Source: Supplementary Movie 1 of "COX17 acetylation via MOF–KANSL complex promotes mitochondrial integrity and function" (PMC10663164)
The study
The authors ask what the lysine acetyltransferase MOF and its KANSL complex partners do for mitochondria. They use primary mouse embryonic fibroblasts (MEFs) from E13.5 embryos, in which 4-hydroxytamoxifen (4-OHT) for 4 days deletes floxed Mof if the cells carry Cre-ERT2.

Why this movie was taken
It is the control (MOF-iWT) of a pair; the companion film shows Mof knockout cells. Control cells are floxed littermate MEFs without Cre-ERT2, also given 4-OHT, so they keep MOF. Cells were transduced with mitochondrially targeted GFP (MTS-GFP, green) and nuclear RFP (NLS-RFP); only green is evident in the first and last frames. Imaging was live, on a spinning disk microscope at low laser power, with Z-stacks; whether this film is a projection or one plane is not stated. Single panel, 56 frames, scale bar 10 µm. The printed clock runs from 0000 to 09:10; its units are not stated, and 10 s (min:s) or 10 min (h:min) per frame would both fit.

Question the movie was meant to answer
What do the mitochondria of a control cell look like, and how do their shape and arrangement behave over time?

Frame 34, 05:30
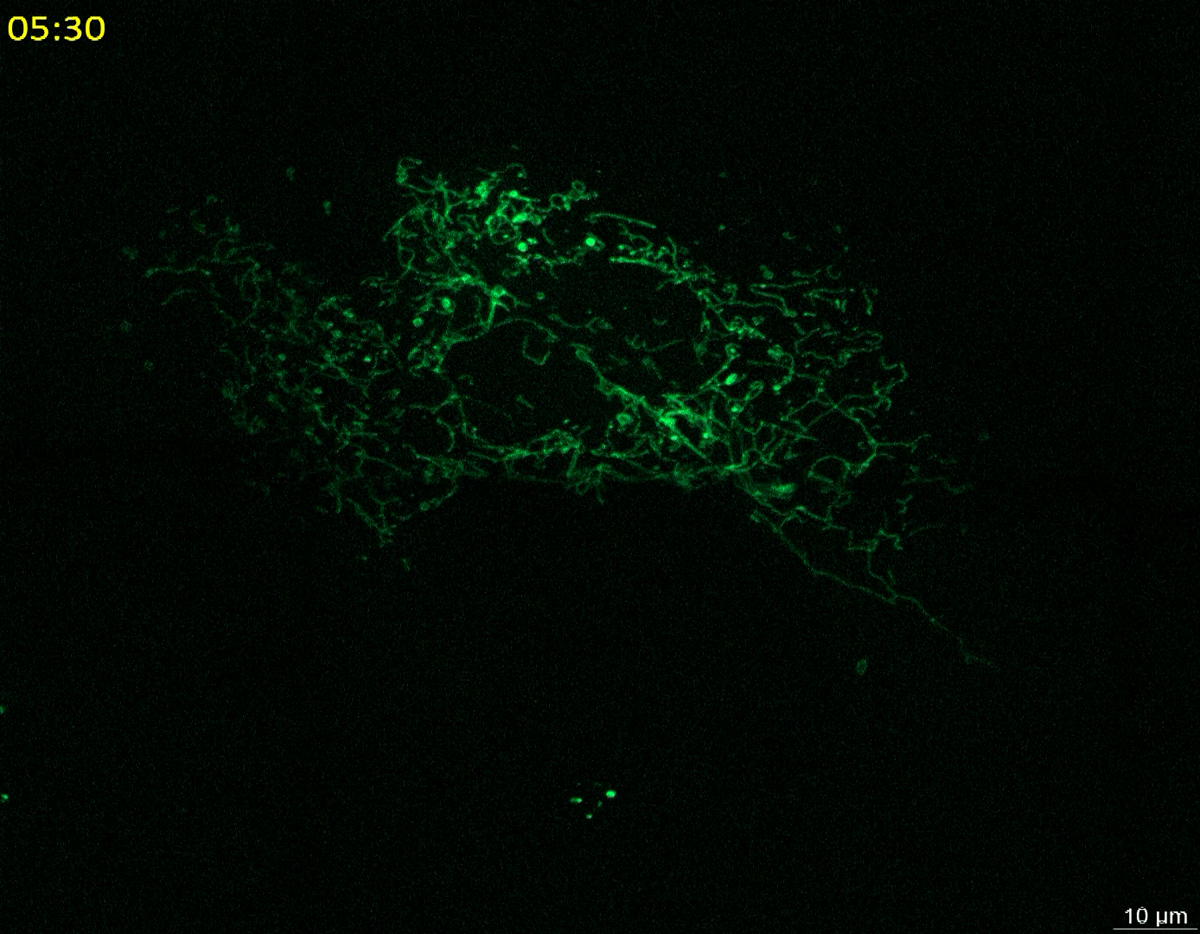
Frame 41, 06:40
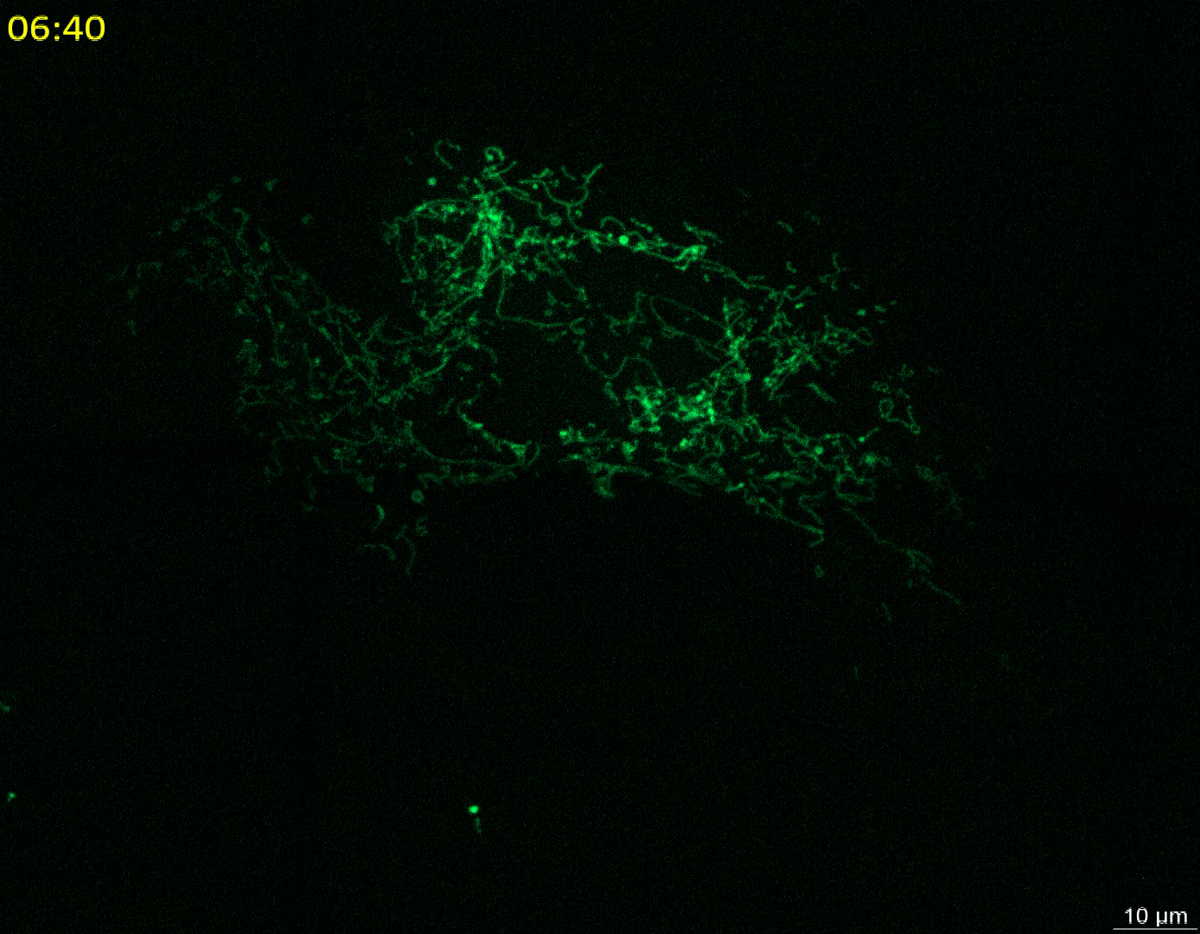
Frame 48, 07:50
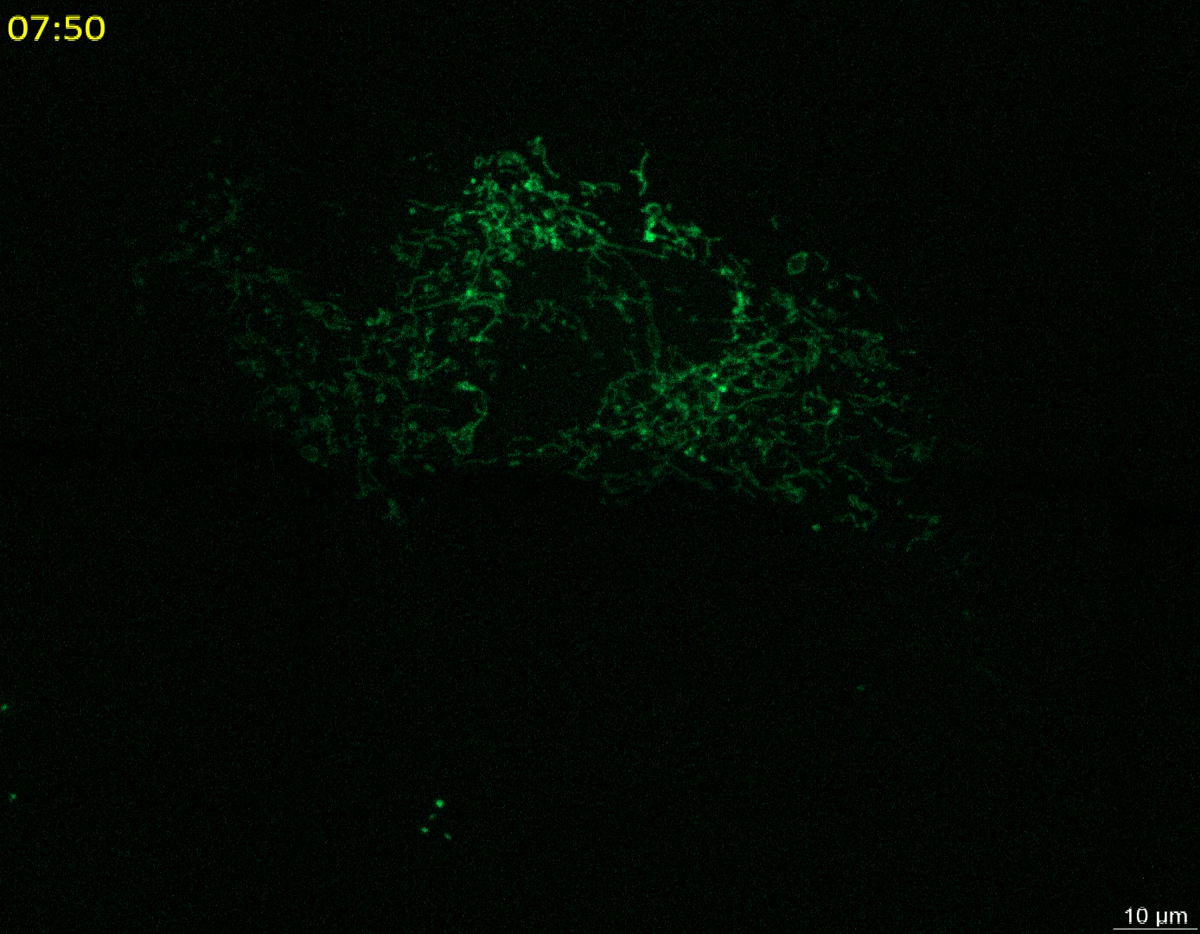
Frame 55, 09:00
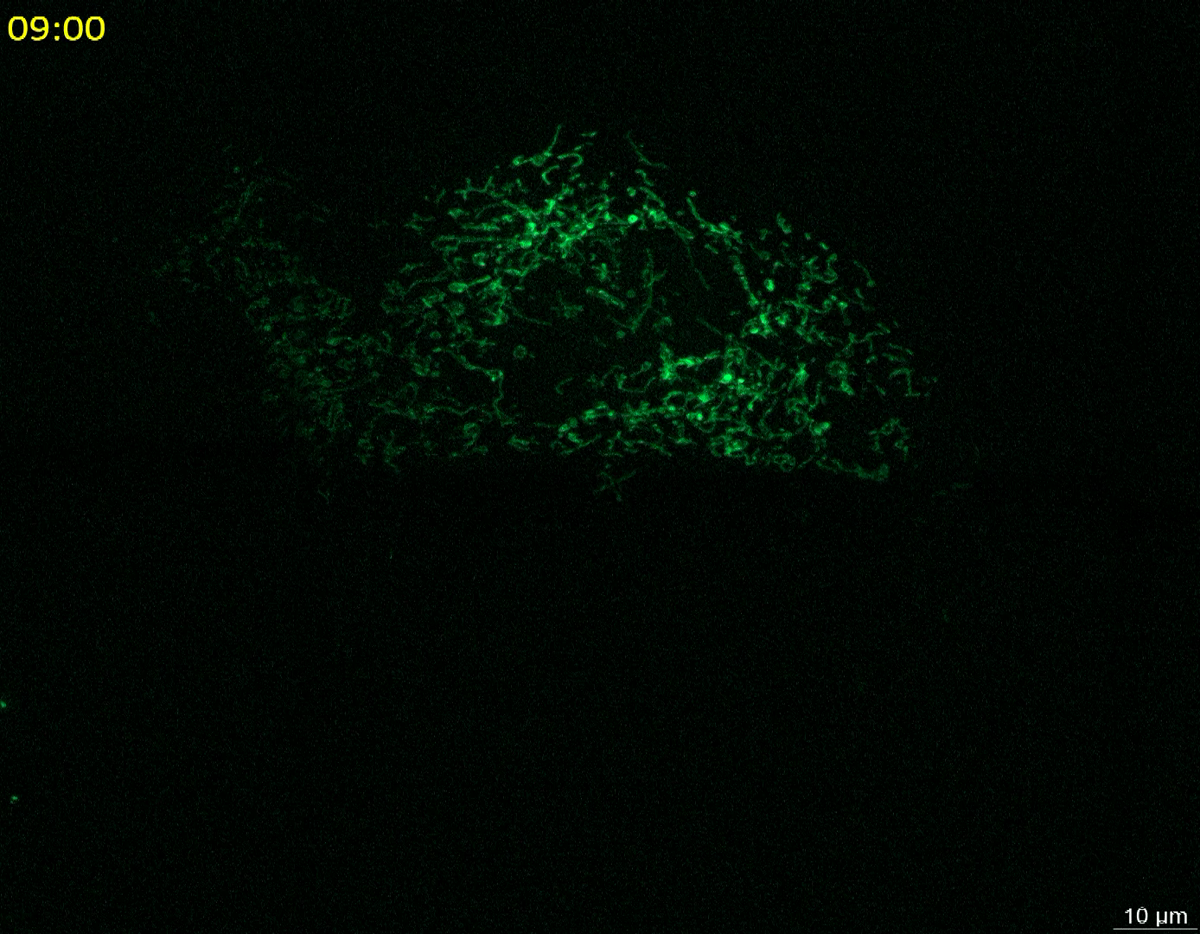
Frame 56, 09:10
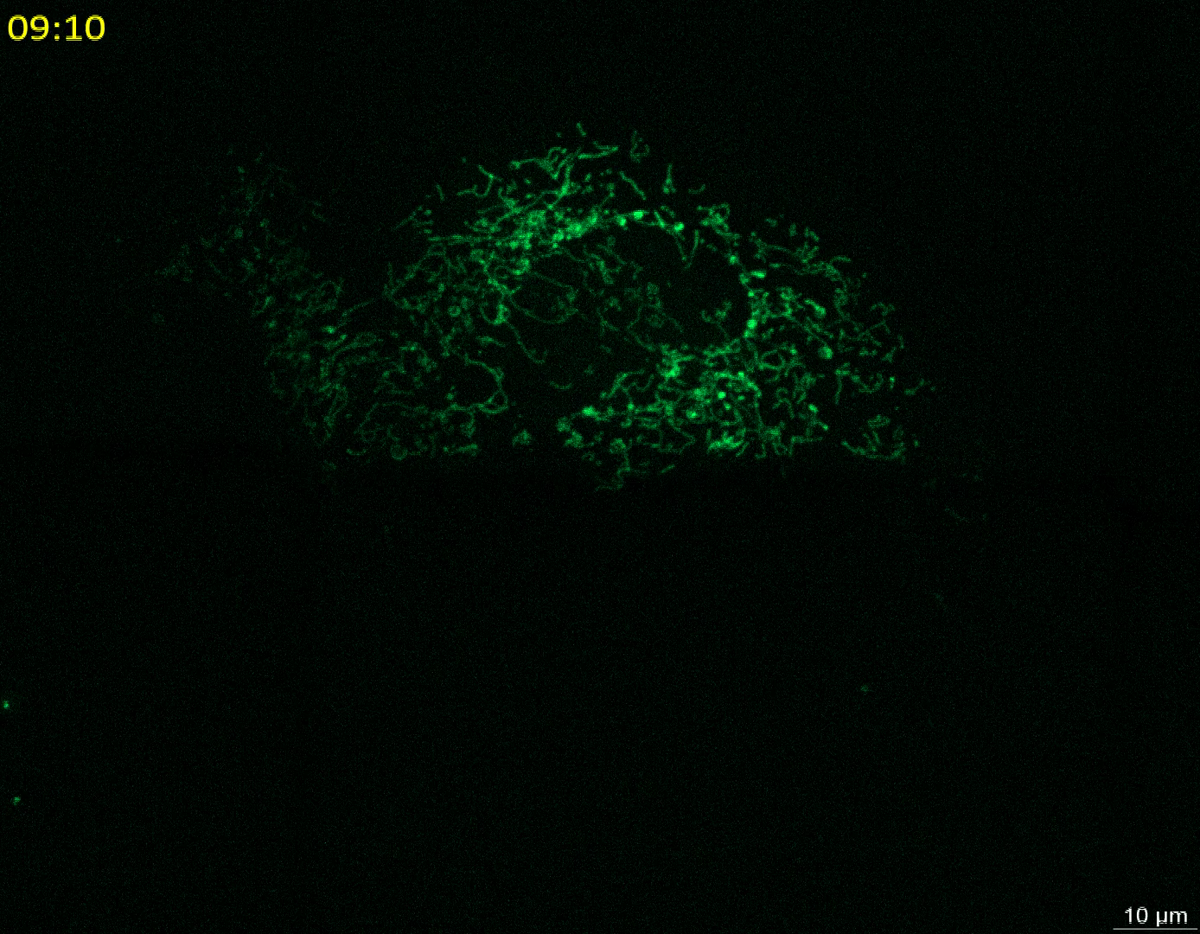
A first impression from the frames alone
The cell may leave a small mitochondrial body behind in its retracted tail. Seen: one tail thread is lost by 05:30, leaving a small ring where its tip was. A faint spot stays near that place in the sheets at 05:40, 06:30, 07:00 to 08:00, 08:20 and 08:30, almost fixed from 07:00 on, while the rest of the mitochondria withdraw by many micrometres. Established: migrating cells can deposit mitochondria in migrasomes on retraction fibres (mitocytosis), and retraction fibres stay anchored to the substrate. Inference: this may be a mitochondrion stranded in a retraction fibre or shed. The notes treat the tail loss as withdrawal only. The spot is faint, and its identity between 05:30 and 07:00 is uncertain.

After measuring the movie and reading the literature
Retreating cell leaves a mitochondrial speck behind
In one control mouse fibroblast, part of a small mitochondrial rod in the retracting tail stays fixed on the dish for the last 15 frames while the rest of the network withdraws 12-19 micrometres from it; one tail of the single knockout cell filmed does much the same, and whether either piece has left its cell is untested.

The claim that matters most cannot be tested here: the films carry no membrane, migrasome or potential label, so they cannot show whether a mitochondrial piece has left the cell. What can be shown is one stranding event in one control cell.

A short rod lies in the retracting tail at frame 30, and a tubule tip occupies its place at frame 32. By frame 34 the outer piece is separate, and at frames 35-36 it is a rod 3-4 um long. It is segmented as two parts at frame 37 and clearly as two pieces at frame 38. The outer piece wanders until frame 41. From frame 42 to the end it is a compact spot, 0.73 by 0.66 um, fixed within 0.2-0.4 um, while a gap of 12-19 um opens to the nearest other bright mitochondria. It exceeds empty-window noise in every frame but the 55th. A census of static isolated dots finds it late and nothing isolated in frames 9-36.

Some measurements complicate this. The rod's brightness matches its two parts at frame 37, but at frame 39 the pieces add up to twice the rod. Another mitochondrion must have been nearby, which suggests that the tail was still connected. No link between spot and cell could be measured, but a matrix label would miss one.

In the one knockout cell, a dot separates from the upper tail tip, slides inward and stays put to the last frame. That film also contains three static dots with no seen origin, so fixed specks are not proof of a mitochondrial source. Over both films, 2 of 5 tail ends inspected left a fixed dot of seen origin. No rate or genotype effect follows.

The best explanation is a stranded piece of tail mitochondrion (80%). It may still sit in a thin process of the cell (48%) or be shed, perhaps in a migrasome (32%). Debris remains possible (12%). Stitching seams near the cell's final edge make the last frames less reliable.

The source paper uses the films for filaments versus fragments; the passages, figures and supplement examined say nothing of stranded mitochondria. The nearest known result is mitocytosis, described mainly in mildly stressed cells, with division of tubule tips before packaging in migrasomes. What remains new is a single filmed sequence in a primary fibroblast without applied mitochondrial stress. A membrane or TSPAN4 label with a potential dye, over many cells, would settle whether the piece is shed.

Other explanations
1. Still inside a thin tail process: about 48% (subset of the best explanation). For: extra mitochondria in the tail at frames 39-41, faint trailing mitochondria on the right to frame 56, knockout left tail occupied again after looking nearly empty. Against: no link seen, fixed for 15 frames.
2. Migrasome or other shed body: about 32% (other subset). For: behind a retracting tail, anchored, 0.7 um, apparent splitting first. Against or missing: no membrane or potential label, no applied stress, no release seen.
3. Debris or a static autofluorescent speck that happened to be there: about 12%. For: moving specks in the control film, a lower-left speck that creeps from x=3 to 16, three static dots of unseen origin in the knockout film. Against: census finds no isolated static dot there before (frames 9-36), and the spot follows from a rod. Colour comparison failed because the windows missed the debris.
4. Noise, compression or hot pixel: under 2%.
5. Stitching seam or focus creating the apparent withdrawal: about 5%. Seams at about y=450-520 and a flat cell edge near them in the last frames; but the gap is 12-14 um by frames 42-46.

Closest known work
Nearest opened: PMC9786993 (passages), reviewing Jiao et al. 2021: mildly stressed migrating cells evict damaged mitochondria in migrasomes on retraction fibres, needing Drp1 and Myosin 19; 4.4 per hour in L929 with CCCP. Same: small mitochondrial piece behind a retracting rear after apparent splitting. Different: stressed cells; here one primary MEF without applied mitochondrial stress, followed from parent rod, enclosure unknown.
PMC11157114 (opened): tubule tips divide and fragments on retraction fibres enter migrasomes; MEFs are listed for a different release route.
PMC11473597 (opened): migrasomes 0.5-3 um, common in fibroblasts, mitochondria listed as cargo.
PMC9023195, PMC5674152: search results only, not opened. Jiao et al. 2021 was not found in the open collection and not read.
Left as new: only the single filmed sequence in a primary MEF, plus one similar knockout event.

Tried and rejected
Faint tether: visible in an averaged picture, not significant after stripe correction. Conserved flux through the split: holds at frames 36-37, fails at 39. First dot census missed the known spot and was discarded; corrected one finds it. Genotype difference: not testable with one cell each. Fainter body beyond the longer thread near (1017,700): still among moving tail mitochondria, not counted. Debris colour test: failed, windows missed the specks.

